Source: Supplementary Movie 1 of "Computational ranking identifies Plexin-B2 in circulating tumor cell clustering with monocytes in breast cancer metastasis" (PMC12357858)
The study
The authors rank cell adhesion proteins from proteomic and clinical data, then test whether one of them, the transmembrane protein Plexin-B2 (PLXNB2), has a role in how tumor cells associate with each other and with blood cells, and in metastasis.

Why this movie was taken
It is one half of a comparison between tumor cells sorted by flow cytometry for high or low surface PLXNB2; this file is the high group, and the low group is a separate movie. The cells come from TN3, a patient-derived xenograft of human triple-negative breast cancer grown in mice. Tumors were dissociated, and the sorted cells were seeded on collagen-coated plates and imaged in an IncuCyte live-cell imager. Green is eGFP from the Luc2-eGFP (L2G) label carried by the tumor cells; what any red signal reports is not stated. Single panel, 13 frames, field 1.70 x 1.27 mm, scale bar 300 µm. No clock is printed and the frame interval is not given; the assay runs for hours. The authors count two or more cells together as a cluster.

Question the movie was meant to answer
Do these cells change in their arrangement or contacts over time, and if so, how and to what extent?

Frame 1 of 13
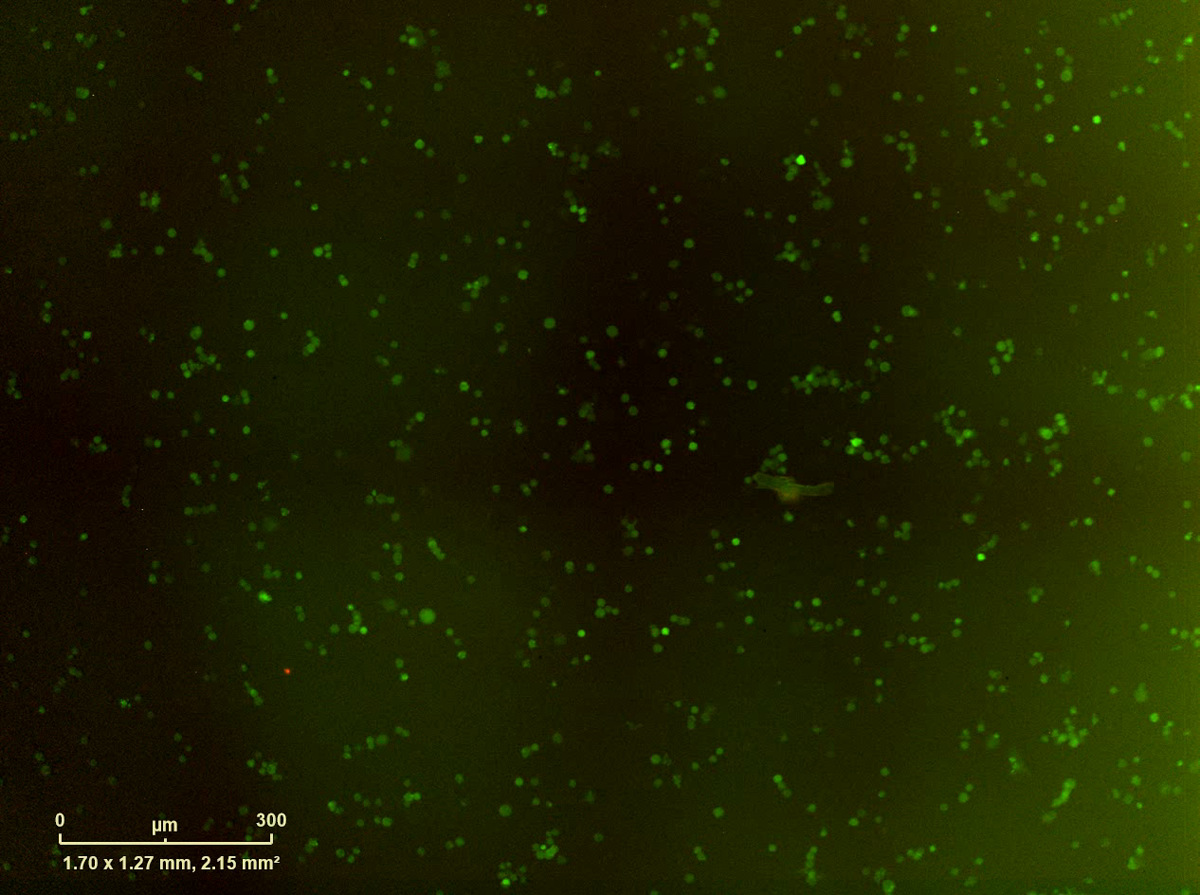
These are human triple-negative breast cancer cells from the TN3 xenograft, freshly separated from their tumor and sorted for high surface Plexin-B2. Plexin-B2 is a transmembrane receptor best known for binding class 4 semaphorins; in other systems its cytoplasmic part acts on Rap and Rho GTPases, which control integrin adhesion and actomyosin tension. It could therefore influence how cells hold each other as well as how they pull and move. Collagen gives their integrins a substrate, so cell-matrix and cell-cell adhesion can compete. The experiment asks whether these cells rebuild contacts after dissociation, a model for the tumor cell clusters that, in other work, seed metastases more efficiently than single cells.

At this point the population is mostly dispersed. Hundreds of eGFP-labelled cells, roughly 10–15 µm across, lie as singles, pairs and small loose groups over the whole field. Most are round with no obvious spreading, as expected of cells that have recently settled and hardly engaged the collagen. Some already touch, in short chains and patches of up to about ten cells, so clustering does not start from zero. One frame cannot tell whether these are incompletely dissociated fragments, chance neighbours or early adhesions. eGFP marks the tumor cells but does not report Plexin-B2 level.

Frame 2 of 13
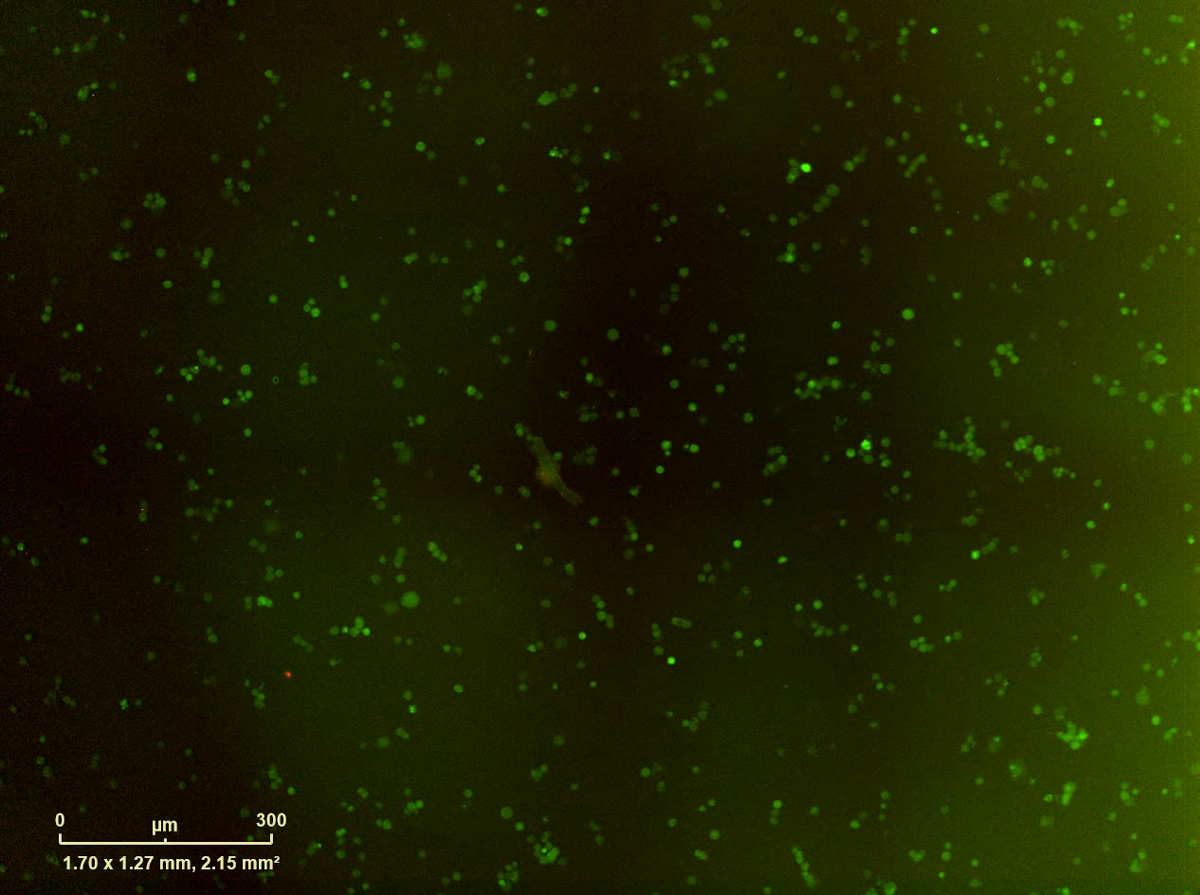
The cells are still settling and sampling contacts, and the neighbours that already touch mostly stay together while their arrangement shifts. An open arc of about ten cells right of centre has refolded into a branched chain, and the group beside it has become a more continuous row. Yet a five-cell group just above them keeps nearly the same layout. Retaining partners while changing geometry suggests weak, adjustable adhesions, probably early contacts in which cells can still roll or slide over one another before stronger junctions and cortical tension could lock them in place.

Many singles remain, and there is no clear population-wide gain in cluster size. Cells are still round, without visible lamellipodia or elongation, so strong traction on collagen is not evident. A little under half of the cells stay within about 6 µm of their earlier position, presumably held by collagen or neighbours, while many of the rest shift by about 27 µm toward the same side of the field. A shared heading fits slow flow carrying loosely attached cells better than crawling. A loose fragment drifted some 340 µm in another direction, so it probably floats higher. A Plexin-B2 effect cannot be inferred yet.

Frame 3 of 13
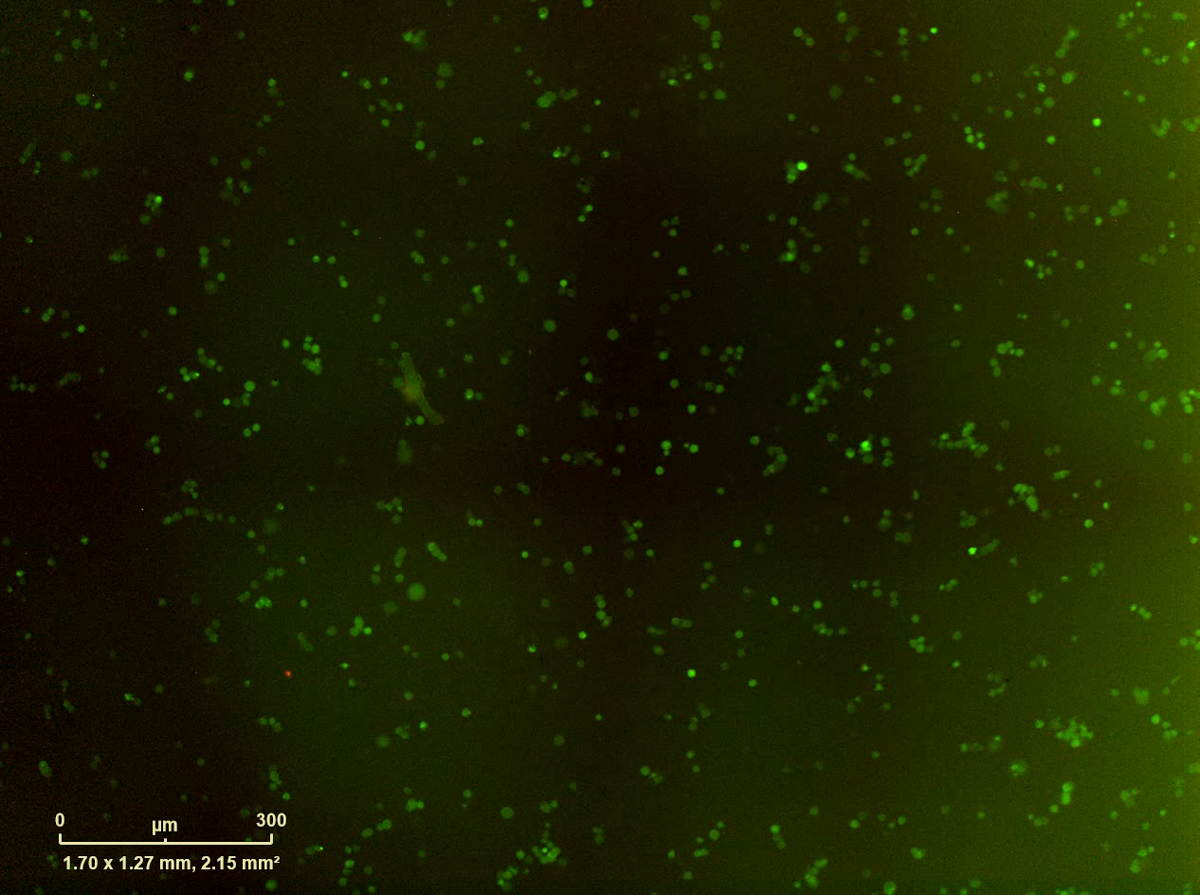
Small groups are beginning to meet as whole units, so clusters can grow by joining each other as well as by collecting single cells. Left of centre, a trio has travelled about 55 µm with its layout nearly intact and now lies against a four-cell group that it was clearly apart from before. Its internal contacts therefore resist whatever moved it. Whether the two groups have adhered or only lie side by side cannot be told yet.

Elsewhere contacts still reorganize. Lower down, a short row has rounded into a tight four-cell knot, leaving one end cell apart, while a loose patch nearer the left edge has opened into a chain. Compaction would fit adhesion and cortical tension pulling cells together, but the chain and the lost neighbour show that many bonds remain weak.

Cells remain round and many are single. About half of them stay in place, which rules out a simple image shift, yet the loose ones again move about 26 µm with the same heading as before, and the trio moved that way too. The bright cluster that had formed the continuous row near the branched chain was also carried about 70 µm this way, largely intact. Slow flow, rather than directed migration, is therefore probably delivering cells and whole groups to one another; the large fragment drifted a further 220 µm.

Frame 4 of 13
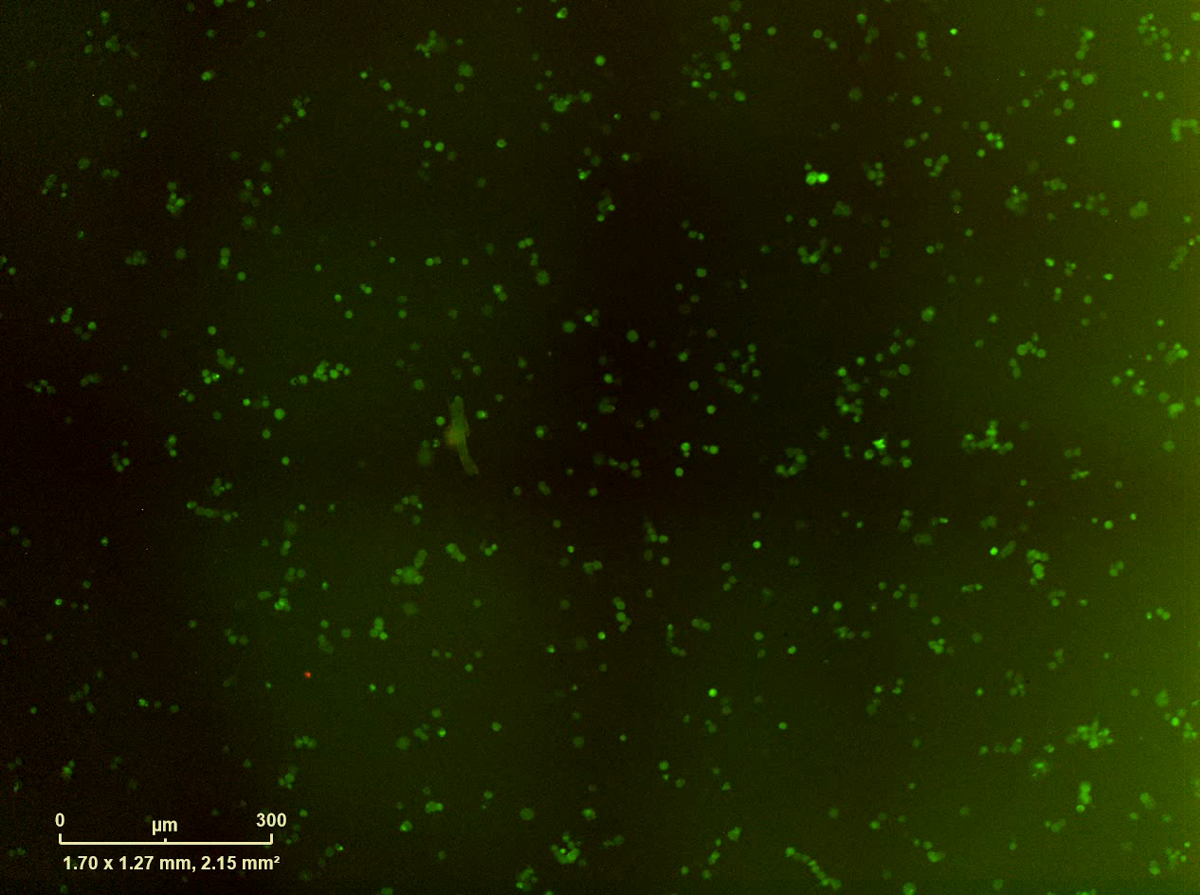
Contacts are both tightening and failing, so the population is still sorting durable bonds from weak ones. Below the drifting fragment, a large round body about 25 µm across, lying alone until now, has moved about 45 µm and settled among small cells that have hardly shifted. The compact cluster there has thus formed by arrival of a new member, not by contraction. Higher on the right a bright cell and its neighbour now form a tight doublet. The branched chain of about ten cells and the five-cell group above it largely keep their layouts, which suggests that some adhesions are beginning to hold. Meanwhile, an elongated cluster to the left of the chain has opened into smaller pieces with gaps between cells.

The adhesion molecules are not labelled. Cadherins are one candidate, but adherens-junction proteins are often low or absent in triple-negative tumors [PMC12881594], and CD44 and ICAM1 support clustering in other such xenografts [PMC8120216, PMC8358026]. Plexin-B2's part cannot be read here. Most cells share a sideways displacement of about 30 µm, probably from the plate or imaging position. Beyond that, loose cells keep the earlier heading by about 26 µm, so flow persists. The fragment moved about 90 µm, less than before. Most cells remain round, and singles are still common.

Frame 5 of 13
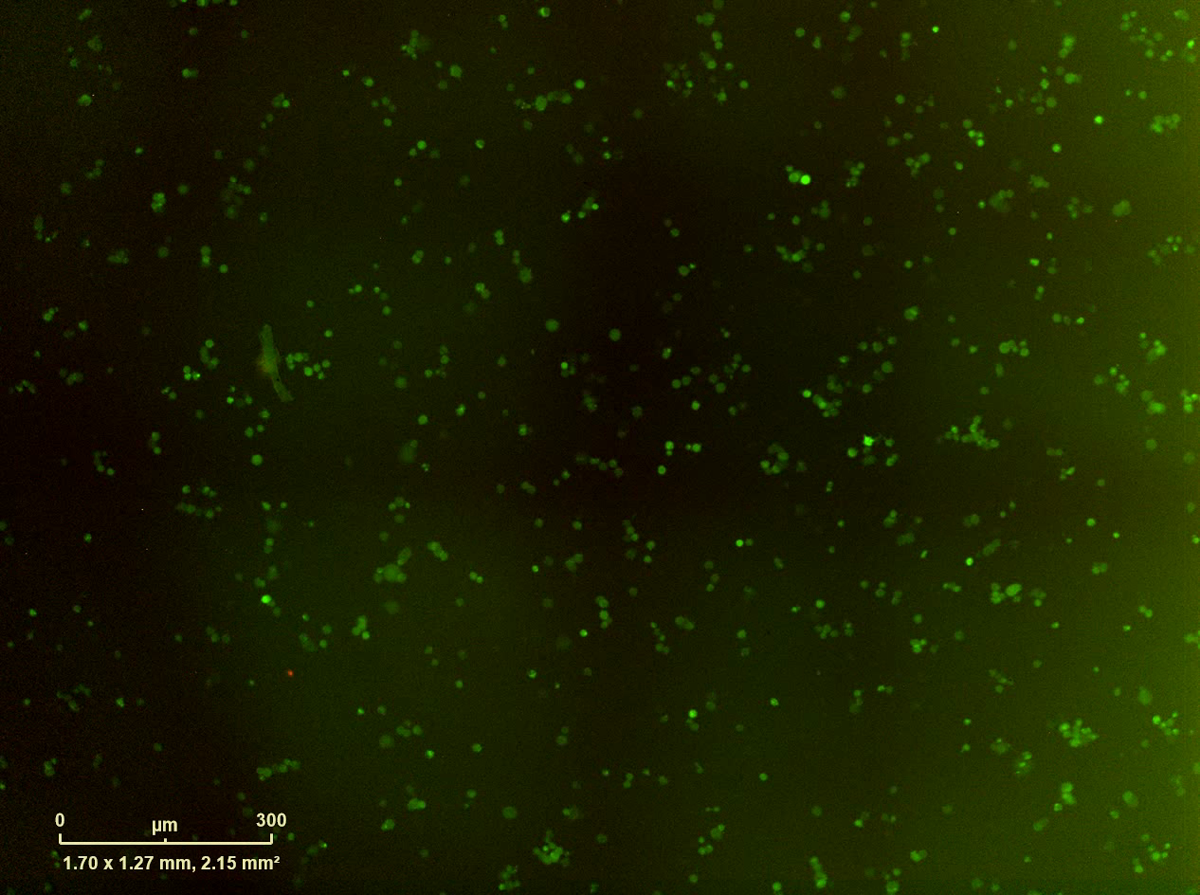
Several clusters are now behaving as coherent units, while looser groups still come apart, which suggests that adhesion strength differs between contacts. The compact cluster around the large round body persists, as do the bright doublet, the open ring and the branched chain right of centre. Lower on the right, an upright cluster appears to have swung into a short row and moved about 45 µm relative to its surroundings without scattering, so its bonds tolerate movement. In contrast, a short row on the left has opened into separated cells. Adhesion reinforced by cortical actin could explain the survivors, but these frames cannot show Plexin-B2's contribution.

More than half of the cells hold position, while loose ones move about 45 µm with the same heading as in earlier intervals, roughly the step of the swung cluster. The fragment drifted nearly 300 µm, so my suggestion that fluid motion was easing does not hold, and passive transport remains a likely source of encounters. One very bright cell to the left of the branched chain has a spiky outline, from protrusions or surface blebs. Most others remain round and many are single. Separate bodies average about 260 µm² against about 230 µm² at the start, so grouping has risen only slightly.

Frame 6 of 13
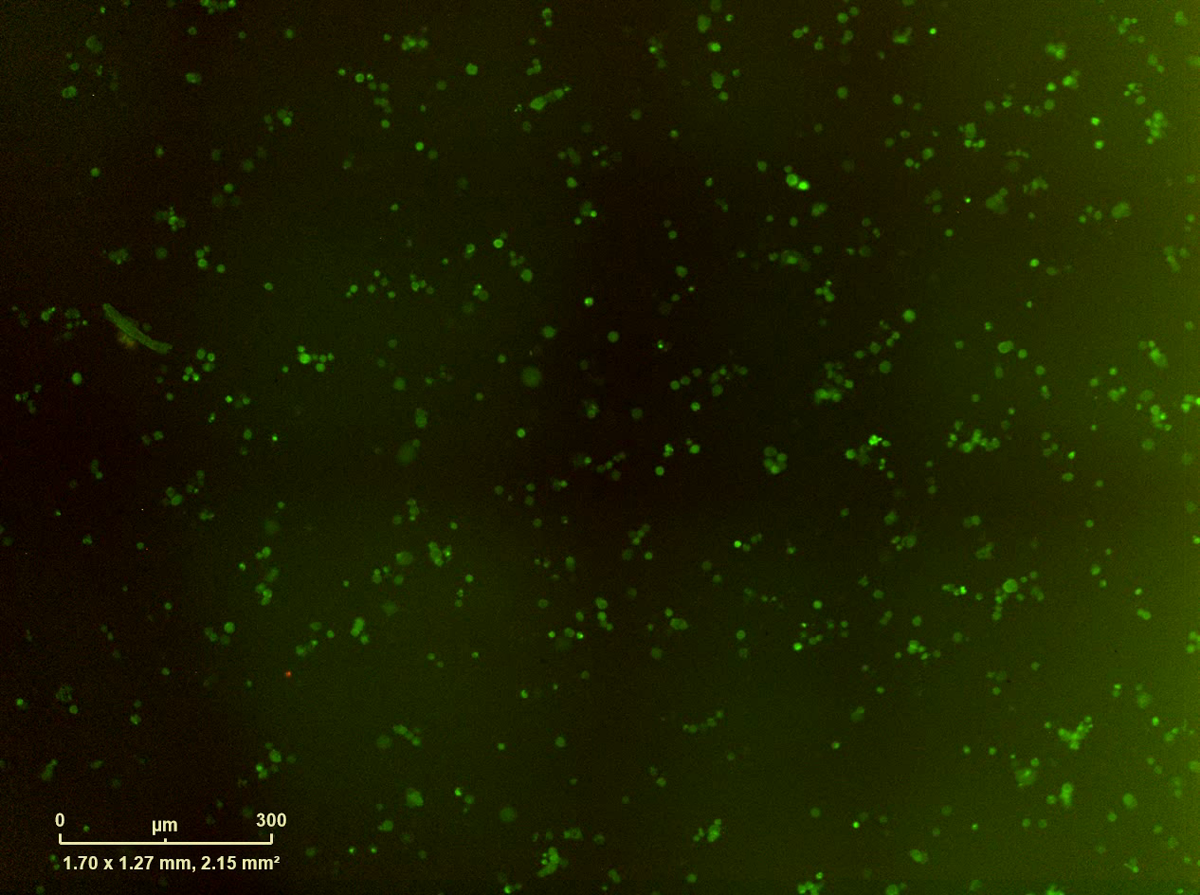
Compaction now outweighs simple rearrangement in several established groups. The open ring right of centre has closed into a tight knot of about four or five cells, the arc above it has drawn into one compact mass, and the loose group once beside the fragment has pulled into a closer cluster. Above the branched chain, the former five-cell group is now one oval body beside a single round cell, and part of the cluster that was carried across the field has rounded from an oval into a smooth body about 20 µm wide. The ring and arc shrank nearly in place, which favours tension within the contacts over transport. Maturing adhesions coupled to contractile cortical actin could do this, but Plexin-B2's contribution is not visible.

Not every contact holds. Left of and below centre, the large round body has gone from the middle of its clump, and the small cells around it lie almost where they were before it arrived. That compact cluster was therefore mostly close packing, with little sign of lasting bonds. The bright doublet persists.

The fragment moved and turned again, by about 200 µm, but loose cells no longer share a clear heading. The gain is mainly tighter packing of existing neighbours; many cells remain single and round, without clear spreading on collagen.

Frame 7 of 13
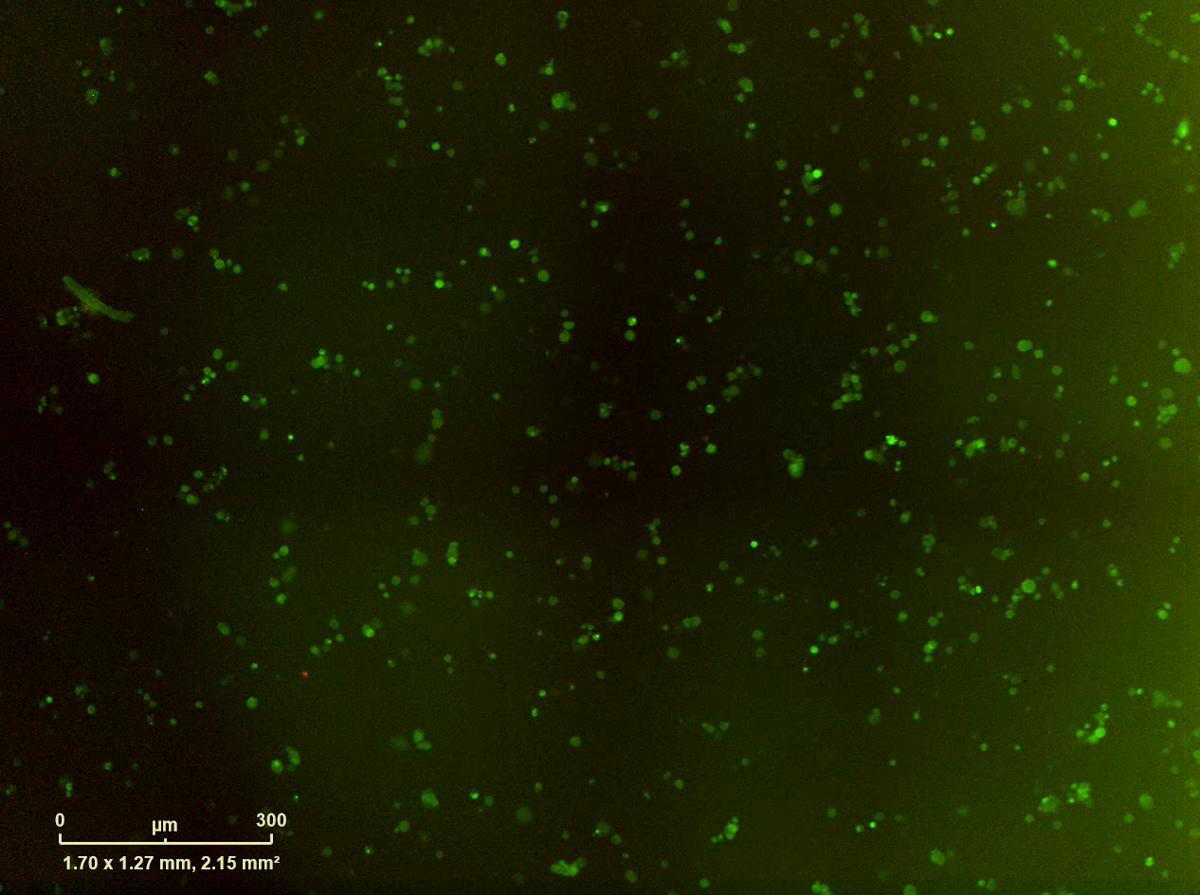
Compaction continues by rearrangement, with cells apparently widening their mutual contacts, but cohesion is still incomplete. The knot right of centre, formed last interval, has changed from a rosette of distinct spheres into a longer mass with blurred cell borders. Near the right edge an elongated group has rounded up, while a loose group above it has condensed, leaving small satellites. Surface tension from contractile cortex acting through cadherin contacts would explain this smoothing, though overlap in depth could also hide borders, and Plexin-B2's part remains untested.

The branched chain of about ten cells shows both tendencies: its middle has tightened while a few cells now lie apart, as if contraction outpulled its weaker bonds. The bright doublet has turned and now sits against a larger, dimmer body, probably including an added neighbour.

Most cells share a displacement of about 25 µm, while the fragment moved about 70 µm the opposite way, so drift persists. Singles remain common, so packing has changed more than the clustered fraction.

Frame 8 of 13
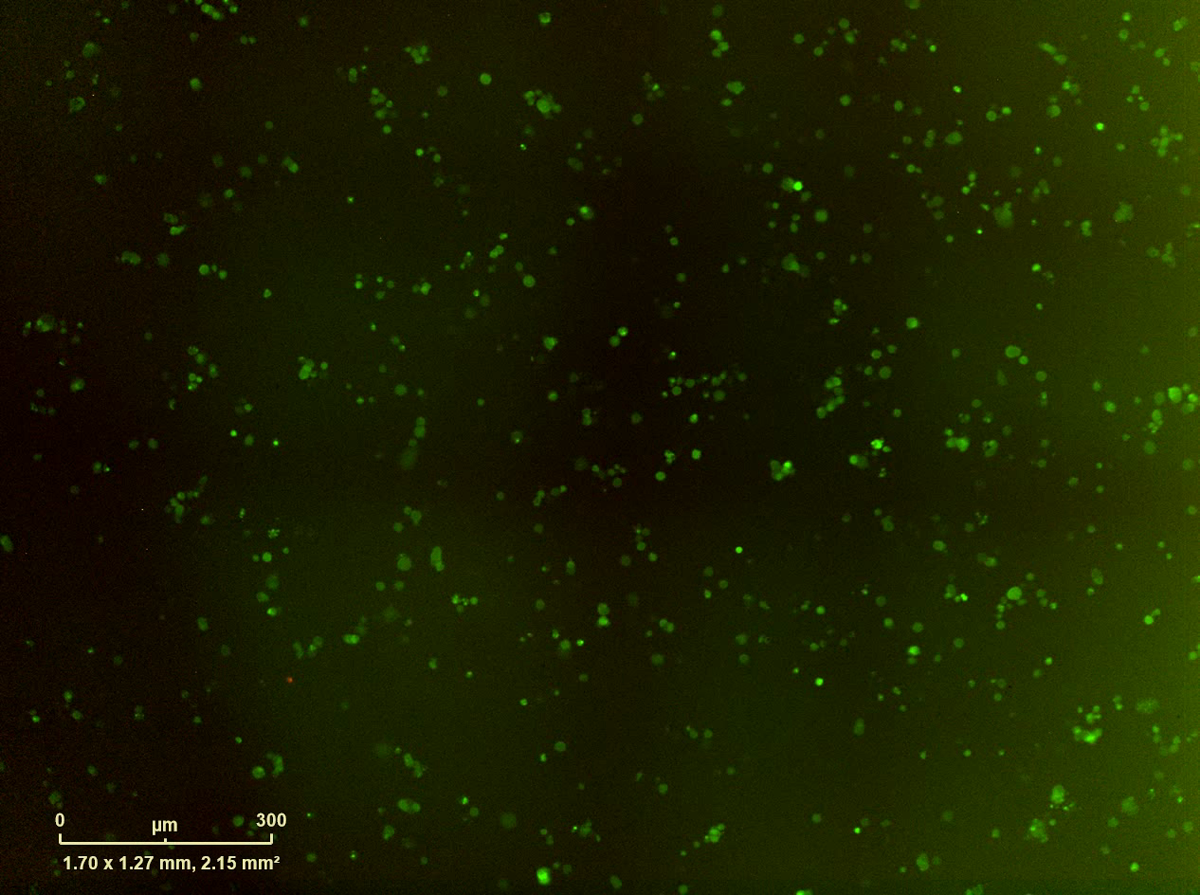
Established groups mostly keep their members but change shape, so cohesion is holding without a fixed geometry. The knot right of centre, whose borders had blurred, now shows separate lobes again, so that blurring was probably partly overlap in depth rather than lasting compaction, as I had favoured. Near the upper right edge, a dense bright body has likewise opened into a rosette of about six cells. Right of centre, the elongated cluster to the left of the branched chain has drawn into a straighter, more continuous column, while the main piece of the chain itself has gathered into a broader, denser cluster. The oval body and its single neighbour above the chain are unchanged.

Some cells are now breaking up. Around the branched chain, at least two small bodies that were smooth or paired are now clumps of bright specks only a few micrometres wide, as apoptotic fragments would look, while cells beside them stay sharp and whole. Death could therefore remove members from groups. The bright doublet persists, but the neighbour it seemed to have gained now lies apart. At the right edge, a large cell or tight cluster has moved about 30 µm toward a neighbouring group, a possible recruitment. The fragment is no longer visible, probably carried out of view. Singles are still common.

